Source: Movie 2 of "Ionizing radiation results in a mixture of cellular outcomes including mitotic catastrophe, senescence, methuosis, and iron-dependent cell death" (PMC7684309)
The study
The authors expose a panel of mouse cell lines to different doses of X-rays and examine how the cells respond, using assays of membrane permeability, caspase activity, nuclear shape, senescence markers and lipid peroxidation, together with microscopy.

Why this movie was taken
It is one of four long time-lapse movies, one per cancer cell line, made to examine cell morphology after a single dose of 20 Gy. This one shows MUCC cells (Murine Uterine Cervix Cancer), which carry a K-Ras(G13R) mutation. Cells were plated the day before irradiation. Sytox Green, a dye that enters cells whose plasma membrane has become permeable, was added 3 h after irradiation, and the plate was put in an Incucyte ZOOM at 37 °C. Single panel: phase contrast (grey) with Sytox Green (green), ×20, one image about every hour. The printed clock runs from day 0, 0:00 to day 5, 18:02 and appears to count from the start of imaging, not from irradiation. Field 1.70 × 1.27 mm; scale bar 300 µm. No unirradiated control is shown in this movie.

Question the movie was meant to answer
How do the shape, number and membrane integrity of MUCC cells change, if at all, over the days after 20 Gy, and do all cells behave alike?

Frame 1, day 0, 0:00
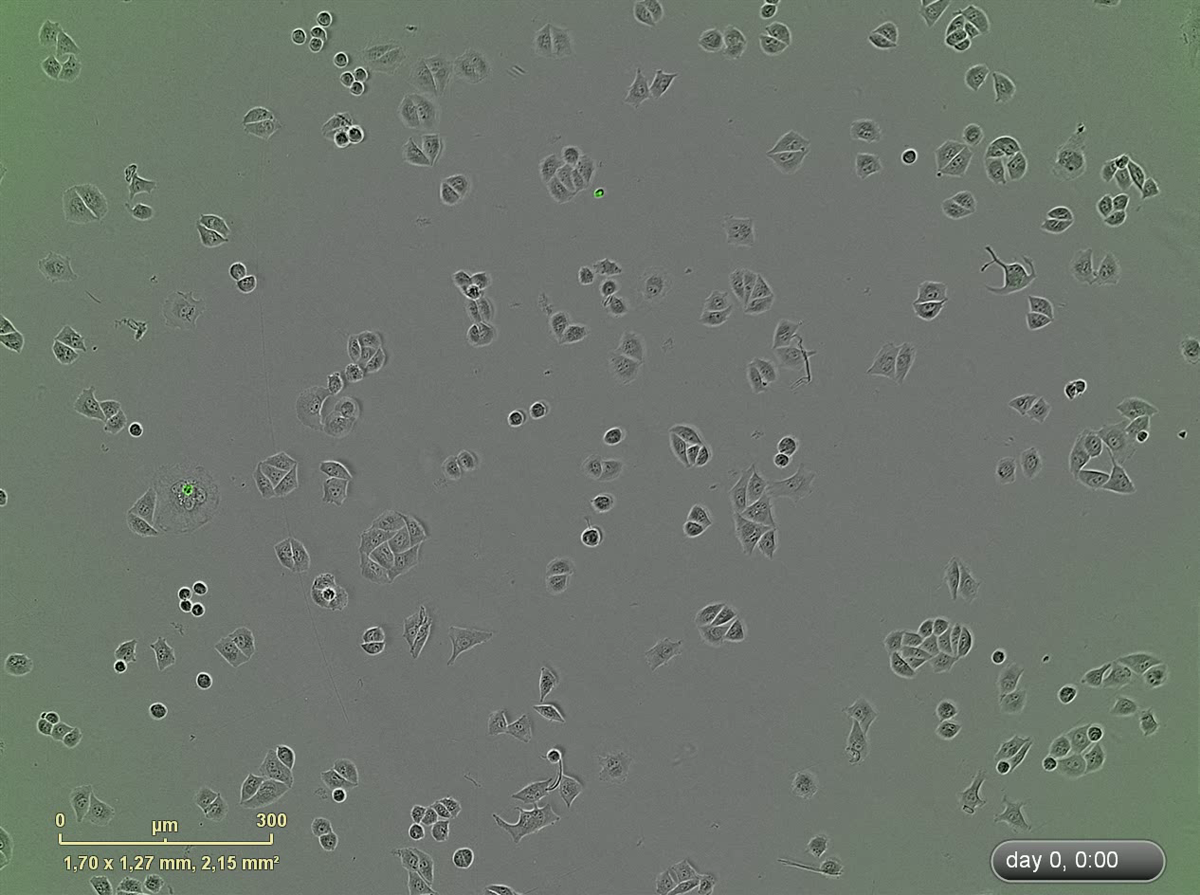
MUCC cells are K-Ras(G13R)-mutant carcinoma cells that normally attach, spread, divide and build epithelial islands. The mutation favours growth signalling, but 20 Gy breaks DNA throughout every nucleus. From other work, checkpoint kinases such as ATM, ATR, Chk1 and Chk2 then hold cells before mitosis. Cells may later die, stop dividing for good, or slip through failed mitoses and become large and polyploid. The movie follows which of these outcomes the cells reach. Sytox Green, kept out by an intact plasma membrane, brightens on DNA once the membrane fails.

Only hours after irradiation, the population is sparse and almost entirely membrane-intact. Most cells are small and compact, roughly 30–40 µm across, and sit as pairs or small islands with close cell-cell borders, probably sisters from divisions since plating. Others are rounded and refractile, singly or in pairs; they could be mitotic, newly divided or poorly spread, and one frame cannot separate these. Sytox marks just two spots: a small body beside an island, and a point within one very broad, flat cell, which may be its own DNA or a dead remnant on it. A few such giant cells already exist, probably predating the dose, so the starting population is not uniform.

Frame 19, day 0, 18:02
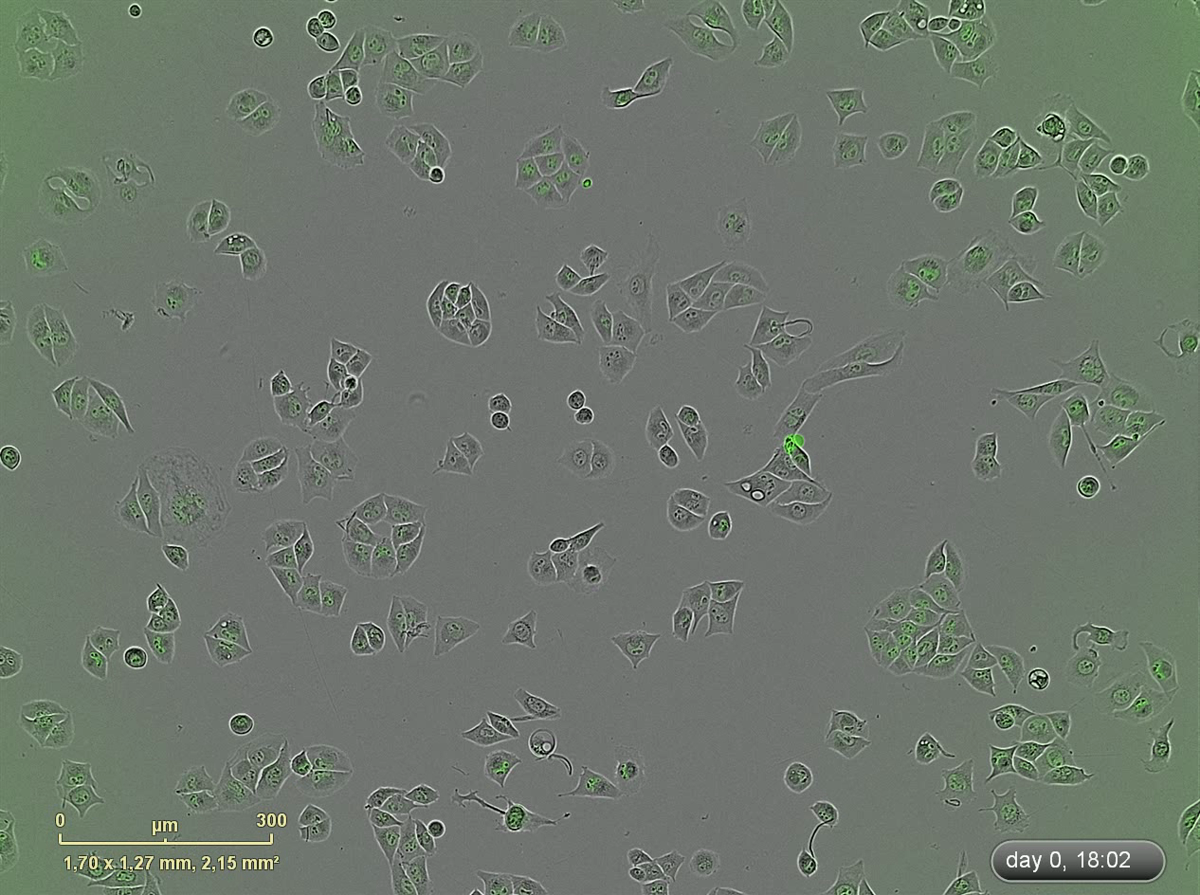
The irradiated MUCC cells have mostly stayed alive and attached, and are spreading and enlarging rather than multiplying. Islands keep much the same membership while individual cells flatten and widen, as expected if growth continues during DNA-damage arrest, although ordinary spreading after plating could contribute. Several rounded cells stayed round for hours before flattening, so these were probably poorly spread rather than mitotic. No wave of division is evident, but isolated divisions could be missed. Cells remain motile, with some elongating out of their groups.

Death is rare. Beside one central island, a cell shrank and blebbed around 12 h, then became strongly Sytox-positive by 18 h; that order fits apoptosis with later membrane failure, but does not prove it. Many spread cells now show faint nuclear Sytox, probably slow dye entry rather than lysis, with uneven background exaggerating it toward the field's edges. The giant cell remains spread after its bright point left, favouring a dead remnant lying on it.

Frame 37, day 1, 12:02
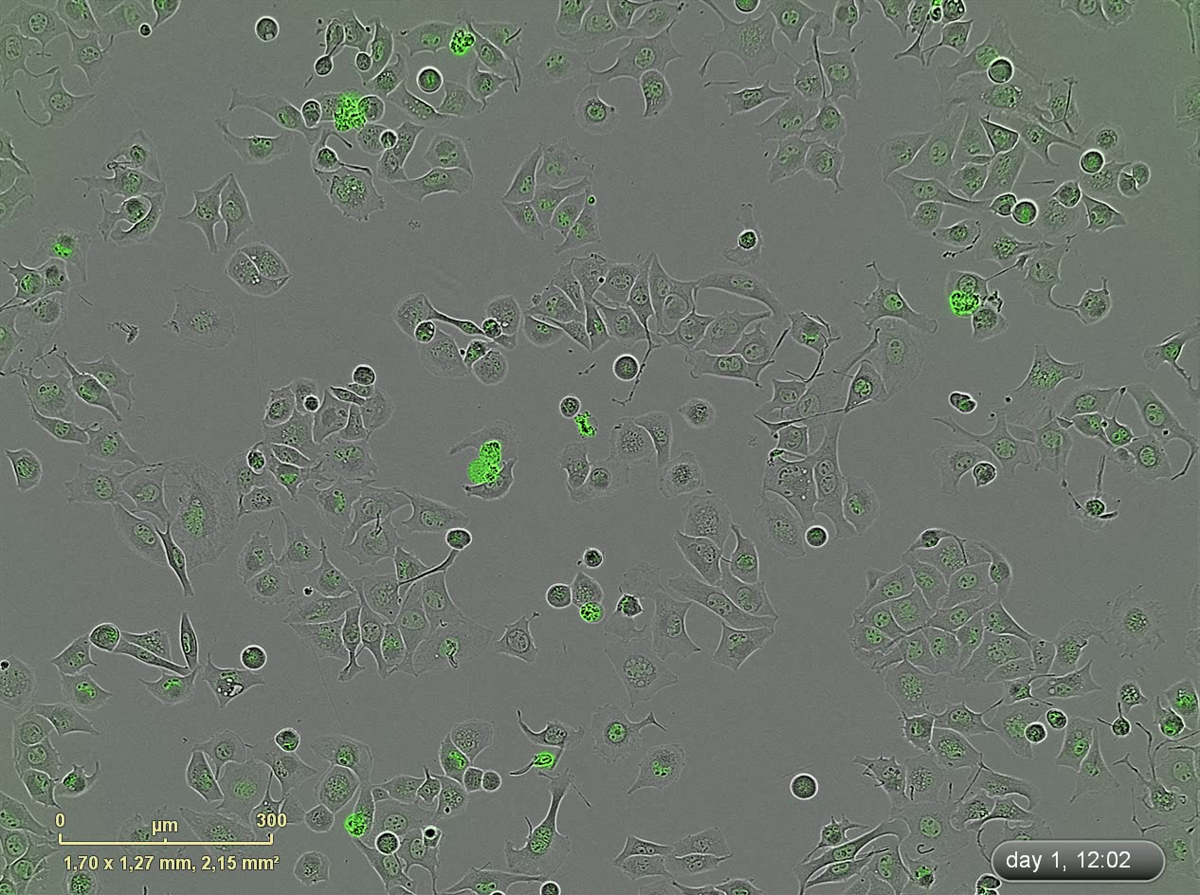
Checkpoint arrest is probably giving way in some MUCC cells, which enter mitosis with damaged chromosomes and fail to finish it. Large refractile cells appear where cells had been spread. In one upper-left island, a flat cell rounded by 20:02, cleaved into two round bodies at 21:02 and was a single flat cell again at 22:02: cleavage that reversed. In the lower-middle field, another rounded by day 1, 3:02 and by 6:02 was one broad cell with several small nuclear bodies, fitting mitotic slippage with micronuclei, though no DNA marker confirms it. Other irradiated cells often fail cytokinesis or fuse soon after dividing (PMC1479380). Islands look fuller because cells have widened: in two sampled areas, cell number stays near 90–100 from the start to now.

Death has risen from isolated to scattered. In a central pair of rounded cells, both blebbed, then swelled and became strongly Sytox-positive within hours. In a nearby pair, only one cell shrank and later stained, so adjacent cells can differ in fate. Blebbing before permeability fits apoptosis with secondary necrosis, without excluding other routes. Most cells keep intact membranes, and many extend long processes.

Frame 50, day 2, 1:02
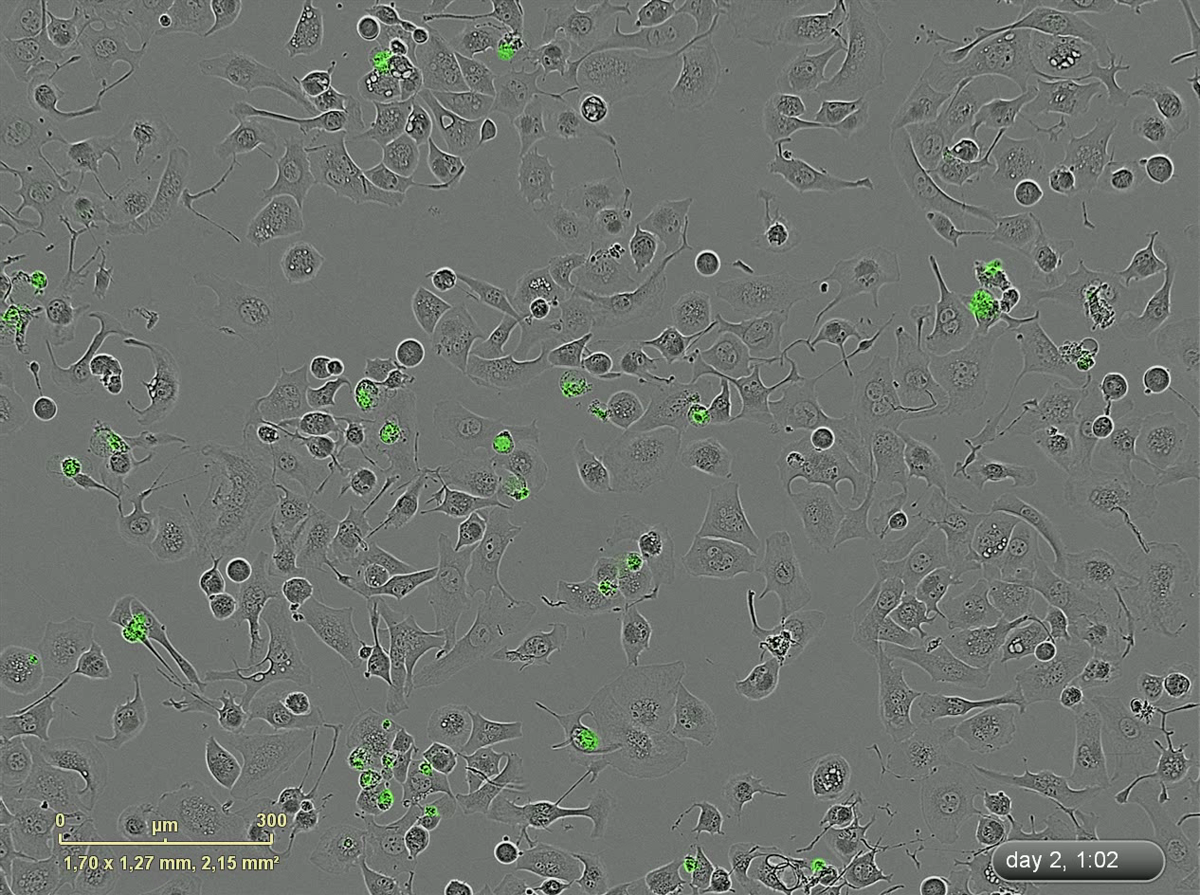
The irradiated MUCC population is splitting further: some cells die, often near one another, while most survivors enlarge without losing membrane integrity. In the lower-left island, spread cells rounded and blebbed from about 16:02, and within nine hours several were fragments, many Sytox-positive. Nearby, a round cell tethered by processes blebbed at 13:02 and was brightly stained by 16:02. Bleb-then-permeabilize still fits apoptosis with secondary necrosis. Clustering could reflect sisters sharing damage and timing, but this is a guess.

Mitosis keeps failing. At far lower left, a spread cell drew in at 15:02, was two unequal round bodies at 16:02, one round cell at 17:02 and one flat, lumpy-nucleated cell by 19:02, so cleavage began and reversed. Survivors look flatter and broader, some exceeding 100 µm, with lumpy or multiple nuclear profiles; a few are heavily vacuolated. Growth with failed division probably produces these cells. Others stay small or spindle-shaped.

The faint nuclear Sytox has faded from most spread cells, including the still-spread giant, while corpses stay bright. The medium's glow faded over the same hours, so free dye or display scaling probably contributed, and "slow dye entry" is weakened.

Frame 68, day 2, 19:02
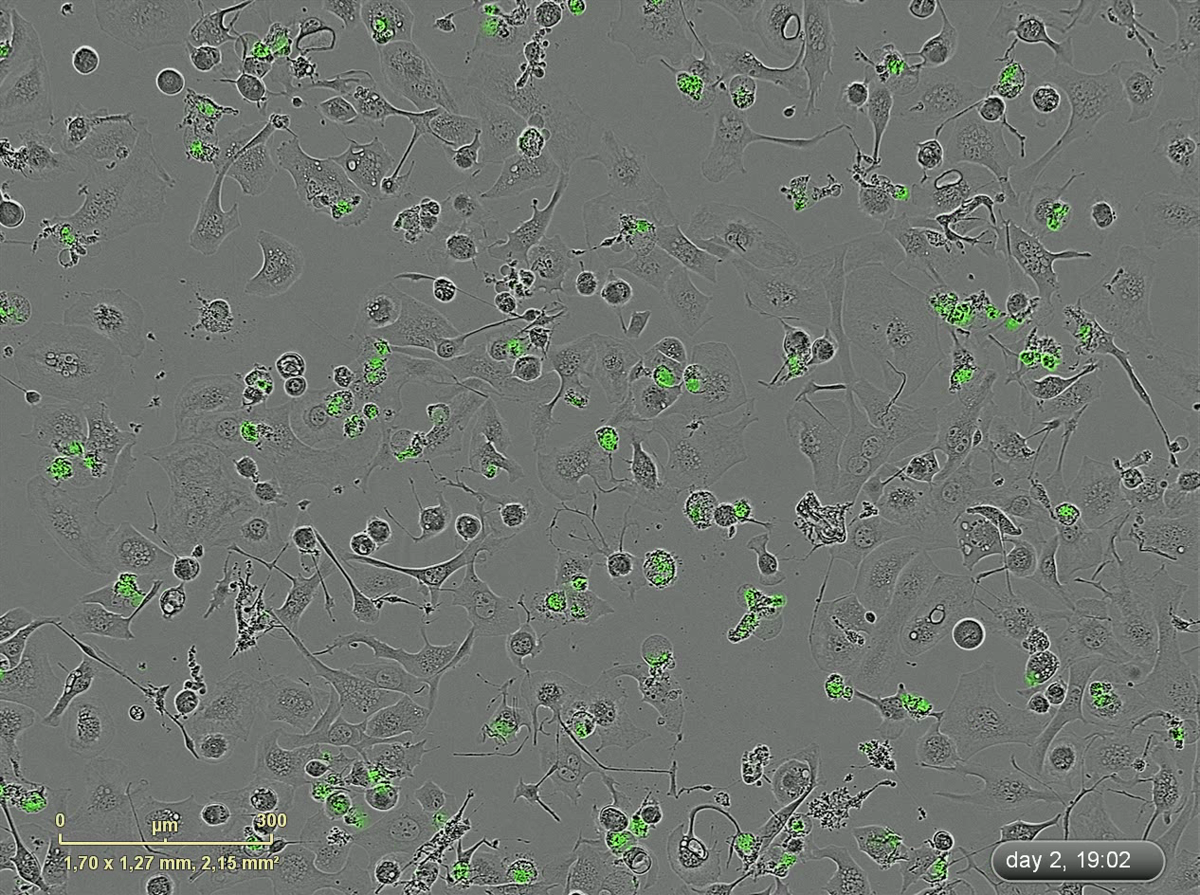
Death has become widespread among the irradiated MUCC cells, and enlargement does not protect against it. Sytox-positive cells or remnants have more than doubled and now lie throughout the field, so the clustering I linked to sisters looks less distinctive. In the central field, a large, flat cell with several nuclear profiles at 7:02 rounded into a smooth, refractile sphere about 45 µm wide at 8:02, was a contracted, blebbing mass at 9:02, took up traces of Sytox at 10:02 and was strongly stained by 11:02. Just below it, a compact cell became a smooth sphere at 15:02, threw out long, beaded protrusions at 16:02, and was a swollen, partly stained ghost by 18:02–19:02. Rounding immediately before collapse fits death in a failed mitosis, though loss of adhesion is possible. Both keep the bleb-then-leak order of apoptosis with secondary necrosis, with a lag of only one to two hours; caspase activity is not measured here.

Other cells pull in to round, unstained bodies trailing thin tethers. They may be attempting mitosis or detaching before death.

Membrane-intact survivors keep widening, some approaching 200 µm with multiple or lobed nuclear profiles. Giants form a growing share of survivors, but whether they are senescent cannot be told from shape alone.

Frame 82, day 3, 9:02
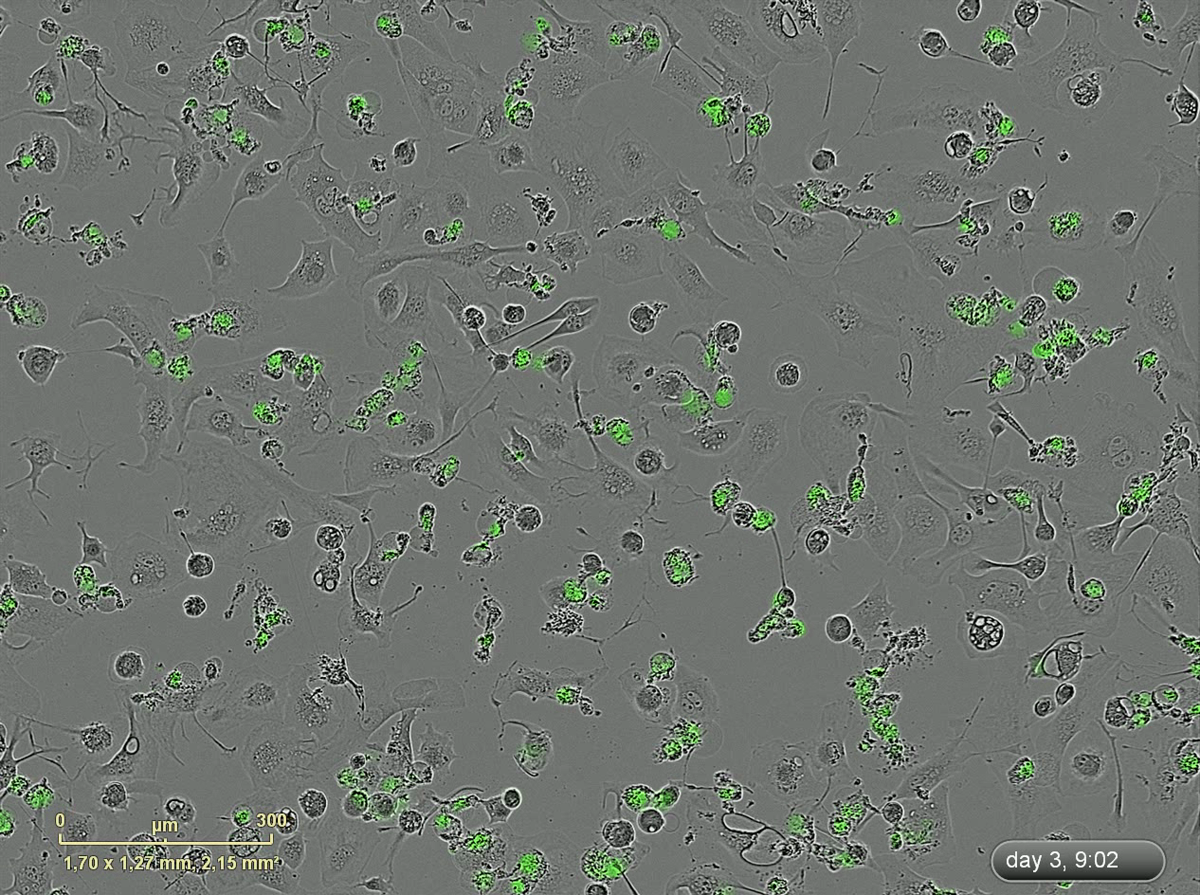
The irradiated MUCC population is now losing cells with little sign of replacement. Sytox-positive remnants have multiplied, gaps are opening, and most attached survivors are broad and flat, with granules or vacuoles around the nucleus.

Cells take different routes to death. In the lower-middle field, one cell blebbed by 21:02 and was stained by day 3, 0:02. Nearby, another appeared large and round at 2:02–4:02, apparently flattened by 7:02, then broke into blebs, still largely unstained, by 9:02. This fits death after mitotic slippage, although chromosomes are not marked. Two adjacent round cells stayed unstained for at least seven hours; one then fragmented, while the other remains round after about fourteen. That is far longer than a normal mitosis, suggesting mitotic arrest or lost adhesion.

Rounding does not always mean commitment to death: a tethered cell near the field centre kept its process, became spindle-shaped and moved onto a dead remnant, so my earlier choice between mitosis and detachment before death was too narrow.

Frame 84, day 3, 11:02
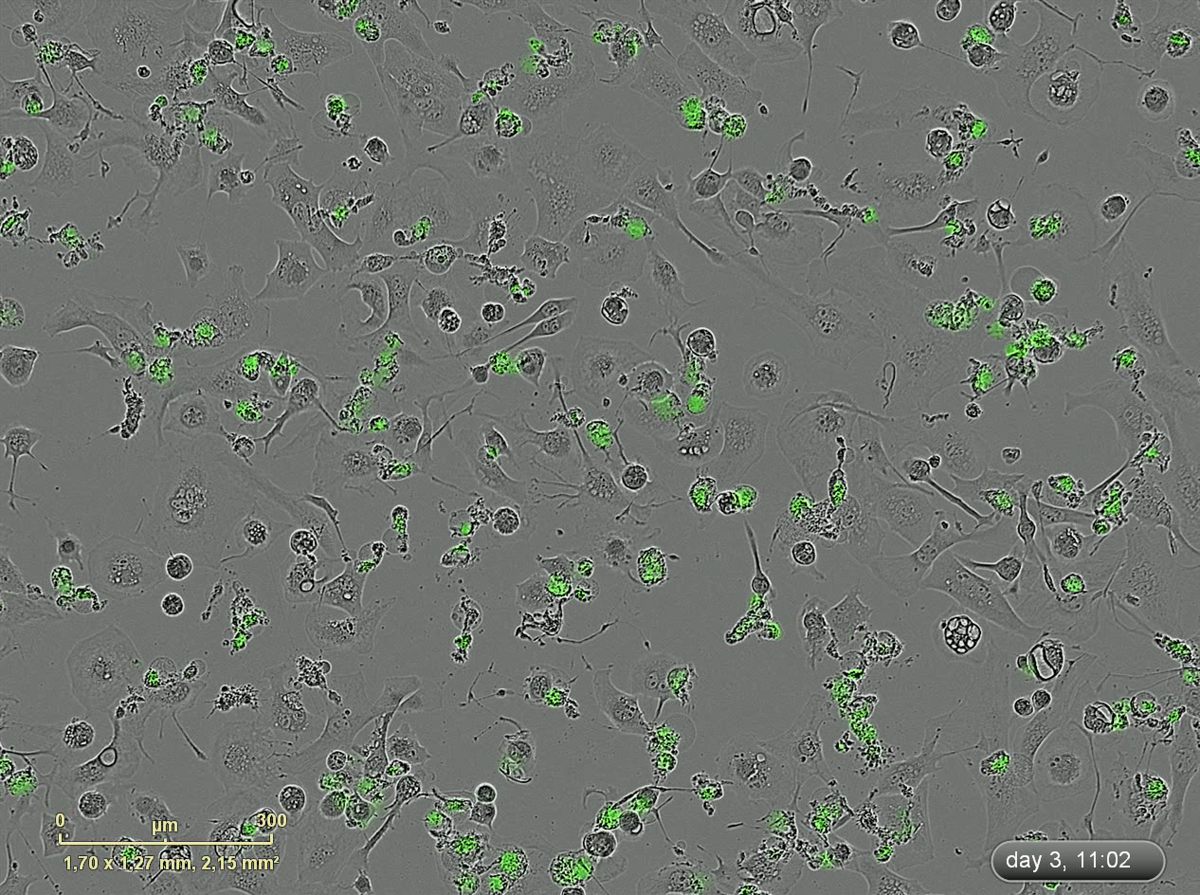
Death and recovery are running side by side in the irradiated MUCC cells, and shape alone does not predict which comes next. In the upper-left centre, a long, flat spindle cell broke into beaded blebs within an hour and had contracted into separate bodies by 11:02, mostly unstained. The lower-centre cell that was blebbing at 9:02 threw out long, beaded protrusions by 10:02 and was a branched network at 11:02, still largely excluding Sytox. Beaded protrusions also follow blebbing in apoptotic monocytes (PMC4490561), and membrane failure here lags collapse by at least two hours, as expected if apoptosis precedes leakage.

Meanwhile, several round cells reattached. One near the centre flattened by 10:02, and another to its upper right spread between 10:02 and 11:02, each as a single cell. Mitotic slippage or restored adhesion could explain this; chromosomes are unmarked. A smooth round cell at lower centre-right became two adjacent bodies by 10:02, but at 11:02 both lay within one common spread margin. That is most likely a late cleavage that reversed, which would leave one binucleate cell rather than two daughters, so there is still little sign of replacement.

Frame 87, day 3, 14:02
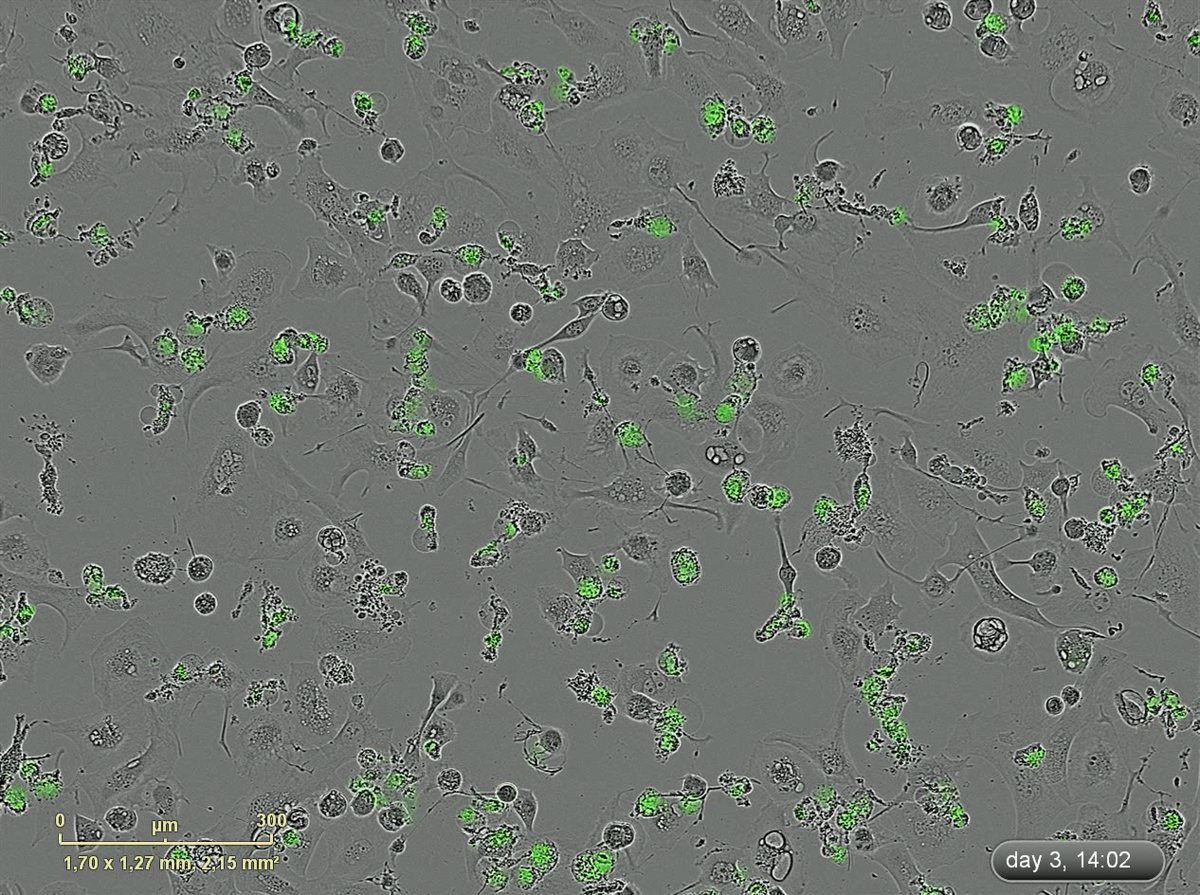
The irradiated MUCC cells keep dying, mostly by abrupt collapse, and rounding remains a fork rather than a verdict. Two cells right of the upper centre, about 300 µm apart, were both smooth, round and unstained at 13:02. One, spread an hour before, had broken into dark blebs by 14:02; the other, lens-shaped at 12:02, flattened again as a single broad cell. Such brief rounding without visible division fits mitotic slippage or passing loss of adhesion; chromosomes are unmarked.

Other cells skip a visible round stage, at hourly sampling. A broad cell right of centre was still flat at 13:02 and a bleb cluster by 14:02, and a branched cell at far left had collapsed by 13:02. Fresh clusters mostly exclude Sytox, whereas the lower-centre cell that collapsed around 9:02 is now stained and has a pale balloon. This supports execution within about an hour and leakage up to five hours later, as in apoptosis with secondary necrosis.

A heavily vacuolated round cell still excludes Sytox while its vacuoles rearrange, probably by fusing, so vacuolation alone is not imminent lysis.

